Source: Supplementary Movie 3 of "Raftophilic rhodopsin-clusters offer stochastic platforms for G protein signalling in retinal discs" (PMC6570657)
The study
The authors use near-infrared fluorescence microscopy to follow rhodopsin, the G protein transducin, the enzyme PDE6 and a phospholipid in native disc membranes of bullfrog rod photoreceptors, as single molecules or as many labelled molecules at once.

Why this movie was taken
It shows many labelled molecules of di-DHA-PE, a phospholipid with two polyunsaturated chains, chosen to represent lipids that disfavour ordered membrane. It carries the dye HiLyte Fluor 750 and was added to mechanically fragmented rod outer segments. The view is of one disc membrane (frog discs are about 8 µm wide) exposed at the bottom of a fragment and lit by a highly inclined 750-nm laser. Grey level reports the labelled lipid; there is one panel. The stated camera rate is 30 frames per second; the printed clock runs from 0 to 8 s. The scale bar is unlabelled (2 µm in the related figure, so probably the same here).

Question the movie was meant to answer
How is this lipid distributed across the disc membrane, and does its distribution change over seconds?

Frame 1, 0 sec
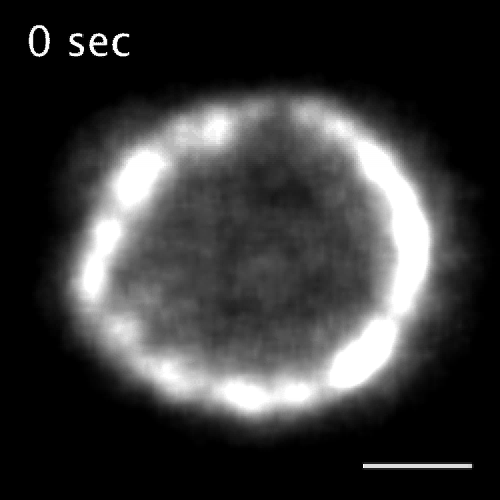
A rod outer segment is a stack of flattened membrane discs sheathed by plasma membrane, and here one frog disc lies exposed at the end of a broken fragment. Its flat faces are packed with rhodopsin, which when photoactivated switches on transducin; transducin then activates PDE6, which breaks down cGMP. These proteins meet by diffusing in or along a very fluid membrane rich in docosahexaenoic (DHA) chains, so any lateral sorting of lipids could influence where they meet. Labelled di-DHA-PE, whose kinked chains pack poorly into ordered membrane, tests whether such sorting exists and how long it lasts.

At the start, the probe is strongly concentrated around the disc's margin, in uneven stretches separated by weaker gaps, while the face carries a dimmer, faintly mottled signal. The lipid may favour the sharply curved rim, but added probe could also have lodged in surrounding plasma membrane, or the edges of deeper discs may add their light; the brightest stretches are saturated, so enrichment cannot be measured there. The face signal exceeds that outside the fragment, suggesting that some probe reached the lamella. Its patches are low in contrast, and one frame cannot separate transient lipid domains from chance fluctuations or noise.

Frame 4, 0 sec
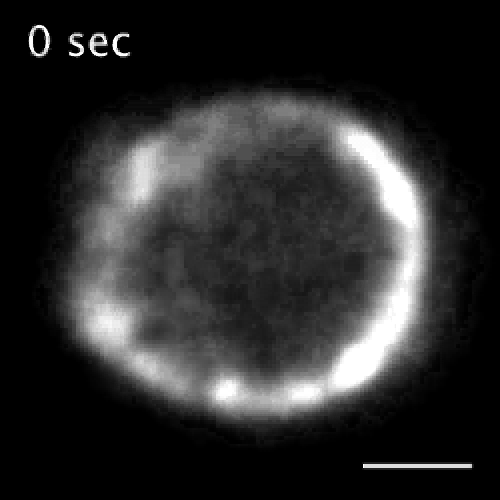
The margin-associated lipid redistributes within about 0.1 s, so its bright stretches are not permanent structures. Three beads along one side of the margin fade into a weaker, broader band. A new patch has formed there, with a dim shelf of probe reaching inward, while the opposite arc stays brightest although its middle has weakened. The gaps shift too, so the patches are not simply pinned at incisures, the notches in frog discs, although so short an interval cannot exclude preferred sites.

Lipids in fluid membranes typically diffuse at a few µm² per second or faster [PMC7006936], enough to cross a patch of this size in roughly 0.1 s, so diffusion is a plausible cause. Flexing of loose margin or plasma membrane in and out of the thin light sheet could produce the same change. Margin and face both lose about a fifth to a quarter of their signal, probably partly by bleaching; saturation hides any equal loss on the brightest arc. The mottling on the face also changes, but too faintly to identify domains.

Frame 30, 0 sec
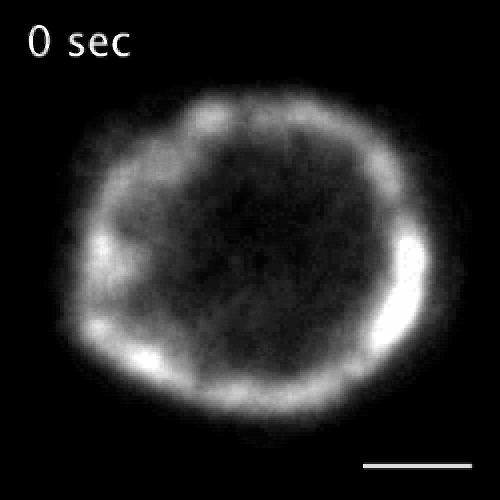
The probe keeps regrouping along the margin, with patches forming, dissolving and re-forming elsewhere within tenths of a second and no consistent direction of travel. The brightest arc loses its upper part and contracts to a shorter stretch, while the weak margin nearby brightens. Bleaching cannot explain such local gains.

Free diffusion disperses any one patch, but if each stretch holds only a limited number of labelled molecules, the same random motion also crowds them by chance, so patches can form without anything holding the lipid together. Flexing membrane could add to this by moving in and out of the light sheet. The lobe now reaching about 1 µm inward and the small step in the nearby outline fit a loose fold, and short-lived lipid clustering remains possible.

The face loses about another third of its signal, nearly all in the first quarter second, and then stops dimming, while the unsaturated margin hardly changes. Bleaching alone should neither stop nor spare the rim, so lipid leaving the lamella, or membrane leaving the light, probably contributes. The face's faint mottling shows no lasting domain. Marginal enrichment thus persists around the disc while its local pattern does not.

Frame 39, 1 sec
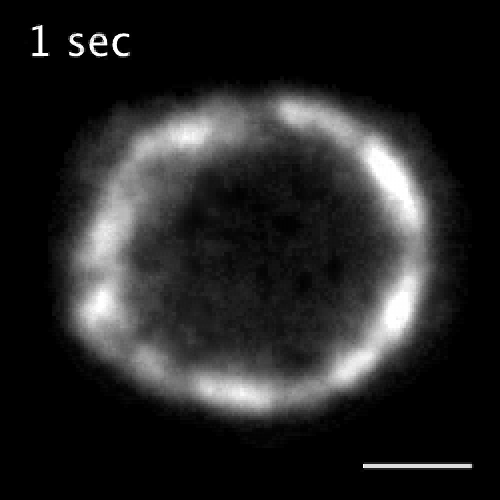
The disc margin reverses its local pattern within a few tenths of a second. The stretch that carried the most labelled lipid gives way to a gap at its upper end, while the formerly weak margin just above it builds into a saturated patch more than 1 µm long. On the opposite side, the inward lobe withdraws and the outline step smooths out as probe signal redistributes along the rim.

Lipid sliding from the old arc into its neighbour could contribute, since diffusion can cover about 1 µm in this time. However, the lower part of that arc stays saturated while the new patch grows, so the gain is not clearly matched by a local loss, although saturation could hide one. Together with the withdrawing lobe, this favours loose membrane flexing through the light sheet, probably with lipid diffusing inside it; brief clustering remains possible. The face stays dim, with only fleeting, weak mottling, so it still shows no stable micrometre-scale domain.

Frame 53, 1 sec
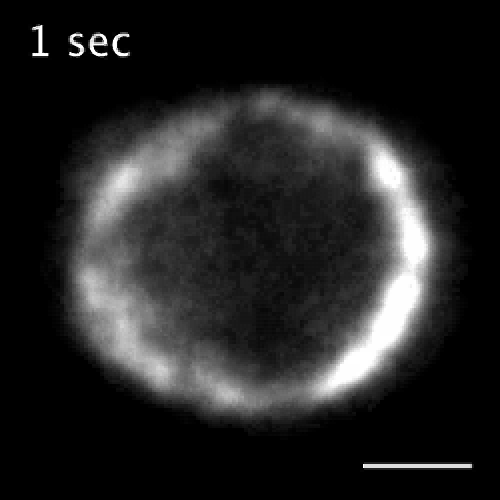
The labelled lipid gathers and disperses on one side of the disc within about half a second, while the opposite margin keeps a long, rich arc. On the changing side, a dim haze of probe first spreads 1–2 µm inward from the margin. Within roughly 0.1 s the haze recedes and the adjoining margin fills to saturation. That stretch then contracts into a compact patch with a gap beside it, and finally fades into a broad, weak band.

This rise and fall of haze and margin could mean lipid exchanging between the rim and the adjoining lamella; diffusion is fast enough, and chance crowding of labelled molecules could build the patch, although its roughly 0.35 s at one place may need some brief retention. The outline shifts little as the patch forms, so I earlier leaned too far toward flexing, although tilting membrane remains possible.

The other side's bright stretches merge and extend upward as the margin near the top dims. Its lasting advantage suggests a slower bias, perhaps tilt or excess membrane there. The face ends slightly brighter than it began, which bleaching cannot cause, but still shows no stable domain.

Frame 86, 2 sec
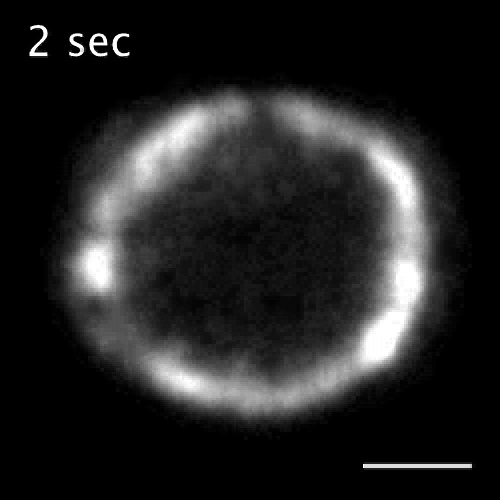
The margin's lipid alternates between clumped and nearly even states within about a second. On the changing side, the broad band breaks into beads, joins into a smoother rim, then gathers into a compact, saturated patch about 1 µm long beside a newly weak gap. Diffusion could have smoothed the beads, and chance crowding of diffusing molecules or brief clustering could have built the patch. Flexing is not excluded: midway, probe outlines a dim pocket about 0.5 µm wide in the same stretch, as a small loop or fold of membrane would.

The opposite arc merges, splits and ends as shorter patches, yet it stays the richest part of the margin almost throughout, at roughly 1.2 times the rim's average. Its internal pattern is therefore transient while its advantage lasts, which supports a slow bias there.

The face first brightens by about a sixth as a veil of probe spreads from the changing side, then loses about a third of its signal as the veil withdraws. Such a rise and fall points to lipid exchange with the rim, or to membrane entering and leaving the light, more than to bleaching. No micrometre-scale domain persists on the face, while enrichment at the margin does.

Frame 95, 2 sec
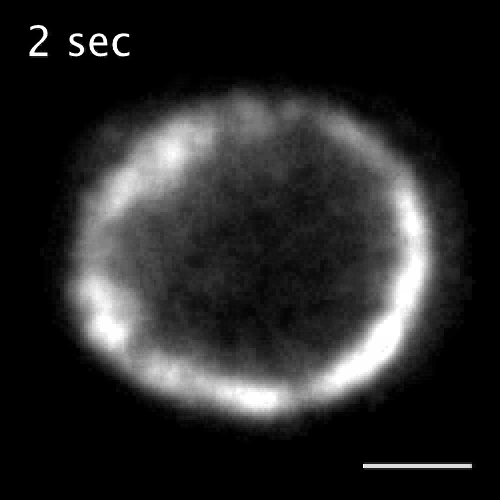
The lipid-rich patch on the changing side disperses within about 0.15 s, and a new one gathers about 1 µm along the margin, where there had been a gap. The old patch dims and breaks into two small beads that melt into a weak band, as diffusion would produce. Meanwhile the gap fills, briefly joins its neighbour in a smooth band, then condenses again. Loss and gain side by side fit lipid regrouping, by chance or in short-lived clusters, though the saturated patches prevent a strict balance, and tilting membrane could mimic it.

Next to the upper part of this margin, a haze of probe reaches 1–2 µm over the face, recedes and returns, ending as a faint veil. The face as a whole brightens by nearly half within about 0.3 s, so bleaching cannot be the main cause of its earlier dimming: lipid exchanging with the rim, or membrane moving into the light sheet, also contributes. The opposite arc rejoins into the longest rich stretch, so some slow bias there remains possible.

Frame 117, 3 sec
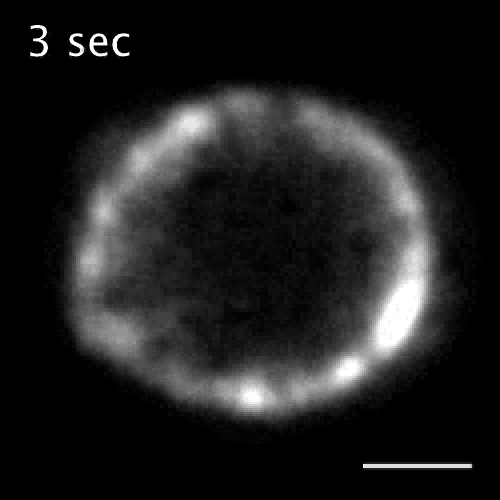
The margin's lipid keeps clumping and spreading, but its patches do not all behave alike. On the changing side, the saturated patch shifts about 1 µm up the rim within roughly 0.2 s. A bead then fades and re-forms several times at nearly the same place over about a third of a second. Recurrence at one spot fits a small fold, or a site where lipid briefly collects, better than random crowding, which has no preferred place. Farther up, another compact, saturated patch climbs about 2 µm along the rim in roughly 0.3 s, if it is the same patch. That is rather far for diffusion alone, so a ripple travelling along the membrane may help.

Just below, a dim plate of probe about 0.5 µm wide narrows within about 0.1 s into a brighter, smoother band, then broadens and dims again. A strip of membrane turning from face-on to edge-on would do this without moving lipid along the rim, so tilting probably contributes here.

The opposite arc is richest in most of this interval, in keeping with a slow bias, but shortens to a saturated patch about 1.4 µm long with a bead beside it. The haze over the face largely retreats and the face loses nearly half its signal, leaving no lasting domain.

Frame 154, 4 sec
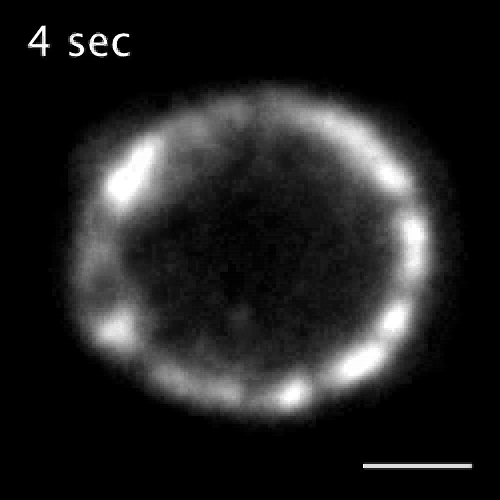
The margin's lipid passes through a nearly even state and then clumps again on both sides of the disc at once. The opposite arc first extends upward into two saturated stretches, withdraws to its lower half and dims toward the rest of the rim over about half a second. Within the last 0.2 s, that side separates into patches roughly 1–1.4 µm apart. The changing side meanwhile gathers a compact bead for about 0.25 s, then gains a saturated patch about 1 µm long farther up and, at the end, a bead lower down with a weak gap between them.

Diffusion could even out the rim and, by chance crowding of labelled molecules, also produce some new patches, but not a shared cue for both sides. Because the opposite outline stays smooth while patches form, a local fold explains them poorly; short-lived lipid clustering or chance crowding fits better, though ripples in depth could look alike. On the changing side, a brief step in the outline still points to moving membrane.

The opposite arc leads clearly at first, at about 1.3 times the rim's average, falls level with the changing side for roughly 0.2 s and ends ahead again. Its bias is therefore lasting on average but not constant. The face still shows no lasting domain.

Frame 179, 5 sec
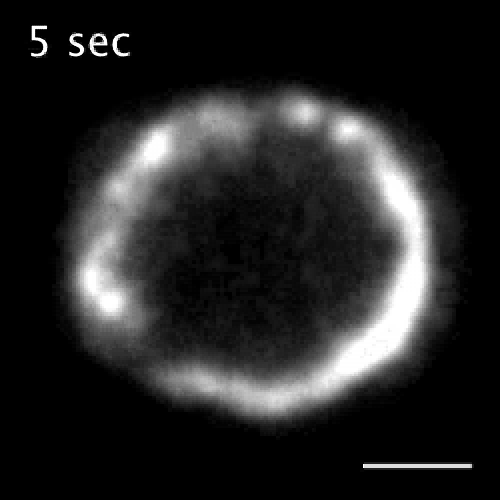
The margin's lipid first evens out, then gathers again, mostly in the last quarter second. On the changing side, the saturated patch spreads into a weak band within about 0.15 s, as diffusion would allow. Lipid then builds a compact bead farther down, where the margin had been faint. The bead persists for roughly 0.25 s and ends as a pair hooking about 0.5 µm inward. That shape suggests a small fold in the membrane, though two neighbouring clusters could look similar.

Meanwhile the opposite arc fades to nearly the level of its neighbours, then fills into a saturated stretch about 4 µm long, and two beads form near the top. Enrichment thus keeps returning to that arc. Because both sides gain together, sliding along the rim seems insufficient. The face brightens slightly at the same time rather than dimming, so lipid drawn from the face is also a poor explanation; membrane moving into the light sheet fits best, with local gathering inside it still possible. The face shows no lasting domain.

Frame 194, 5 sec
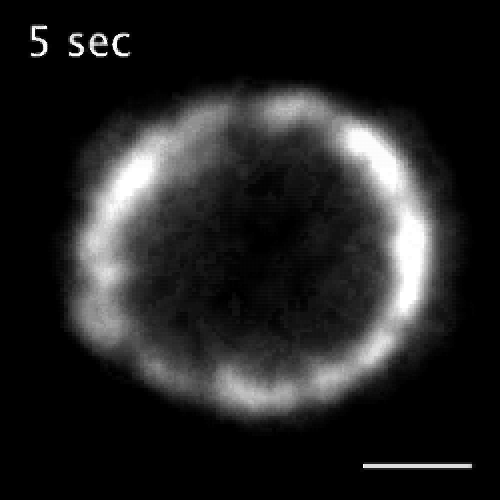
The lipid-rich zone on the opposite arc switches back and forth between neighbouring parts of the rim. The long stretch contracts within about 0.2 s into a wedge-shaped lower patch, while the rim above becomes a broad, dim band. About 0.1 s later the upper part is rich and the lower weak; the lower patch then returns, and the interval ends with it weak again.

Lipid sliding about 1–2 µm along the rim could barely keep pace, and chance crowding alone would hardly regather it so often. The outer edge straightens beside the wedge and rounds when it disperses, so flexing or tilting membrane probably contributes. I therefore dismissed membrane movement on this arc too readily, although clustered lipid might itself bend the rim.

On the changing side, the hooked pair soon becomes one bead, then a dim plate. Farther up, lipid gathers into a saturated patch more than 1 µm long that is still in place about 0.25 s later, when the interval ends. The face still shows no lasting domain.

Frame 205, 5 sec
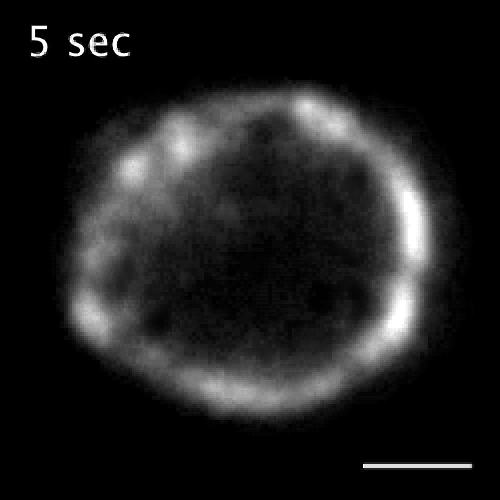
The rim's lipid evens out and clumps again within about 0.1 s on the opposite arc. Its two long saturated stretches dim into a beaded band, then two compact patches appear about 3 µm apart, near the old stretches' outer ends, with weak margin between them. Diffusion could blur the stretches but would hardly refill nearly the same spots so quickly, so membrane moving through the light sheet is likely, with brief clustering still possible. The arc ends as two smooth stretches with a gap where it had been rich.

The changing side holds lipid longer: its upper patch shortens but stays near one place for another quarter second, about half a second in all since it formed. That is much longer than most patches here last, so a fold or retained lipid is more likely than chance crowding. It then gives way to two beads 1 µm apart with haze reaching inward. Below, a dim plate condenses into a patch beside a dark pocket about 0.5 µm wide, which fits a fold. The face still shows no lasting domain.

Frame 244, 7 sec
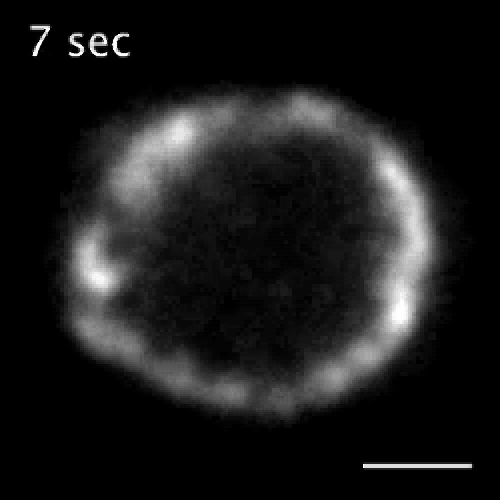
The margin's lipid changes shape as well as position. On the changing side, the two beads and their haze become a dim plate about 0.8 µm wide. Over roughly 0.5 s this narrows into a brighter band, then a straight, nearly saturated stretch about 1.5 µm long, before dimming and broadening again. As it narrows, its peak signal rises by about two fifths but the total across the rim by only about a fifth. Membrane turning from face-on to edge-on would do this with little gathering of lipid, so tilting is probably a main contributor.

Just below, a saturated bead that had lasted about 0.25 s spreads into the rim. Roughly 0.8 s later lipid is again concentrated at nearly the same place, now hooking inward beside a gap. This part of the rim also held patches near 1, 2, 4 and 5 s, so it looks like a recurrent site, perhaps a fold or an incisure mouth.

The opposite arc forms a straight-edged, saturated stretch about 2.5 µm long that shifts downward and shrinks to a compact patch, then the rim above refills. The flattened outline again suggests moving membrane. Over this second neither side leads: both are about equally rich. The face remains dim, with no lasting domain.

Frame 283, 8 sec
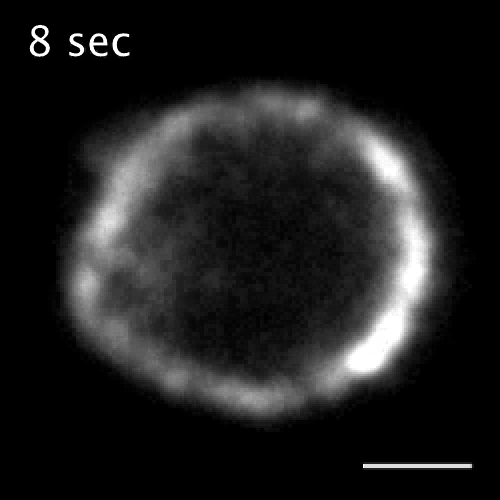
The disc margin keeps a lipid-rich region on the changing side for about a second, but the concentration wanders within it. The inward hook rounds into a bead, which lies up to about 1 µm farther along the rim before returning near its start, if it is the same bead. The return to that place supports a recurrent site, though a loosely defined one.

In the last 0.2 s the bead fades, while probe reaches 1–2 µm over the adjoining face around a dark pocket about 0.5 µm wide. Lipid may be spreading onto the lamella, or a fold may be opening into the light sheet. Above it, the rim flattens into a smooth band with faint probe left outside, suggesting another membrane layer, perhaps plasma membrane or a deeper disc edge.

The opposite arc splits, refills and ends rich along about 4.4 µm, saturated in three stretches that add up to about 3 µm. The face ends about two fifths brighter than it began. Gains in both, despite bleaching, require incoming lipid or, more simply, membrane moving into the light. Throughout, marginal enrichment outlasts its patches, and no micrometre-scale domain persists on the face.

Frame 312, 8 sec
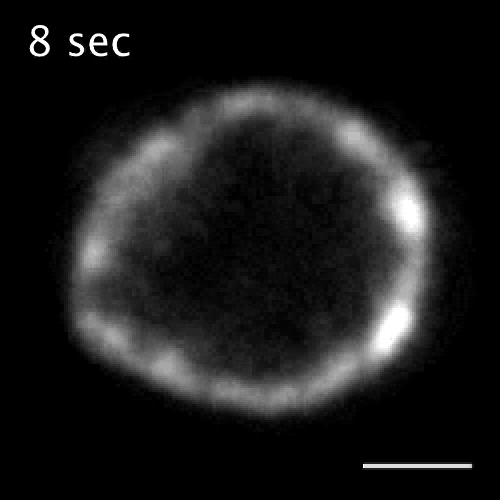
The margin's lipid condenses, evens out and starts to clump again in under a second. On the changing side, the smooth band and the haze over the nearby face give way within about 0.15 s to two compact patches, one of them at the recurrent site. These regroup into beads about 1.5 µm apart as the haze recedes, consistent with lipid gathering from the lamella or a fold leaving the light sheet. Single beads still flare briefly, one beside a dark pocket about 0.5 µm wide, before the rim on this side becomes nearly even and dim. The outline next kinks and straightens, so membrane is still moving. A weak gap ends near the recurrent site, so that site is favoured but not always filled.

The opposite arc splits into slightly offset, overlapping stretches, perhaps membrane at different depths. It then loses most of its saturation, refills to about 3 µm twice within 0.3 s, and breaks up in the last 0.1 s into two compact patches about 2 µm apart. Bleaching cannot explain the refilling. The face first brightens by about a fifth, then loses about two fifths of its signal, without any lasting domain; the rim alone stays enriched.

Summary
A rod disc holds rhodopsin, transducin and PDE6 on a fluid, DHA-rich membrane, where they meet mainly by lateral diffusion. Labelled di-DHA-PE tests whether that membrane sorts polyunsaturated lipid.

At 0 s the margin carries most of the probe, in saturated stretches, and the face a dim mottle. Within 0.3 s the face loses about half its signal; after that it brightens and dims again several times (peaks near 1.7, 2.7 and 8.2 s) while falling overall, so bleaching is only part of the story. From then to 9 s, rim signal repeatedly spreads into bands and regathers into patches, typically about 1 µm long. A typical patch loses half its contrast in under 0.1 s and is gone by about 0.25 s, widening as it fades as if spreading at roughly 1 µm²/s; a few stay about half a second. Under this flicker lies a slower pattern: two opposite flanks stay richer than the margins between them, one flank leads in about four fifths of frames, and two sites about 2 µm apart on the other refill repeatedly. Diffusion fits the spreading, and chance crowding of a few tens of labelled molecules per micrometre would give flicker of this size. Recurrent sites, folds and patches that brighten as they narrow suggest that flexing or tilting membrane adds to it; brief lipid clustering remains possible.

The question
The movie answers this partly. The labelled lipid signal is uneven: a rich margin surrounds a weaker face in every frame. The overall ring lasts 9 s, while its local pattern changes within tenths of a second, as comparing 0, 1, 3, 5 and 8 s shows. I saw no lasting micrometre-scale domain on the face; its faint mottle fades within about 0.15 s, although small or brief domains could be hidden. Three points stay unclear: whether the ring is disc rim, plasma membrane or deeper disc edges; how strong the enrichment is, because bright stretches saturate; and whether patches are chance crowding, lipid clusters or moving membrane. No ordered-phase marker is shown, so exclusion from ordered membrane is untested.

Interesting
1. Lipid signal stays concentrated at the margin as the face darkens. In a companion movie of the same paper, whose label is not named on screen, probe instead fills the face and is brightest near its centre, so a ring is not simply how any disc looks here. Curved rim may favour kinked chains, an ordered centre may exclude them, or added probe may reach plasma membrane first. Plasma membrane is naturally poor in polyunsaturated chains [PMC10303579], so affinity for it would be unexpected. I am confident of the pattern, not the cause. Testing: co-label peripherin (rim) and the CNG channel (plasma membrane), and compare a saturated lipid carrying the same dye.

2. Patches regather, sometimes on both sides at once (around 4–5 s), and the face often brightens with the rim. Chance crowding, clustering and membrane moving through the light sheet could all contribute; I moderately favour crowding plus movement. Testing: raise the labelled fraction, which should shrink chance flicker; image an unselective membrane dye simultaneously, where shared flicker means movement; track single molecules for slowing inside patches.

3. The two rich flanks face each other across the disc. Tilt, excess membrane or oriented dye in polarised light could each cause this; my confidence is low. Testing: rotate the laser polarisation, then the illumination direction.

4. Dark pockets about 0.5 µm wide, bordered by probe, appear beside the changing margin (clear at 5 s), close to the recurrent sites. They could be folds, vesicles or incisure openings, perhaps caused by fragmentation. My confidence is low. Testing: correlative electron microscopy, and comparison with gently isolated intact outer segments.

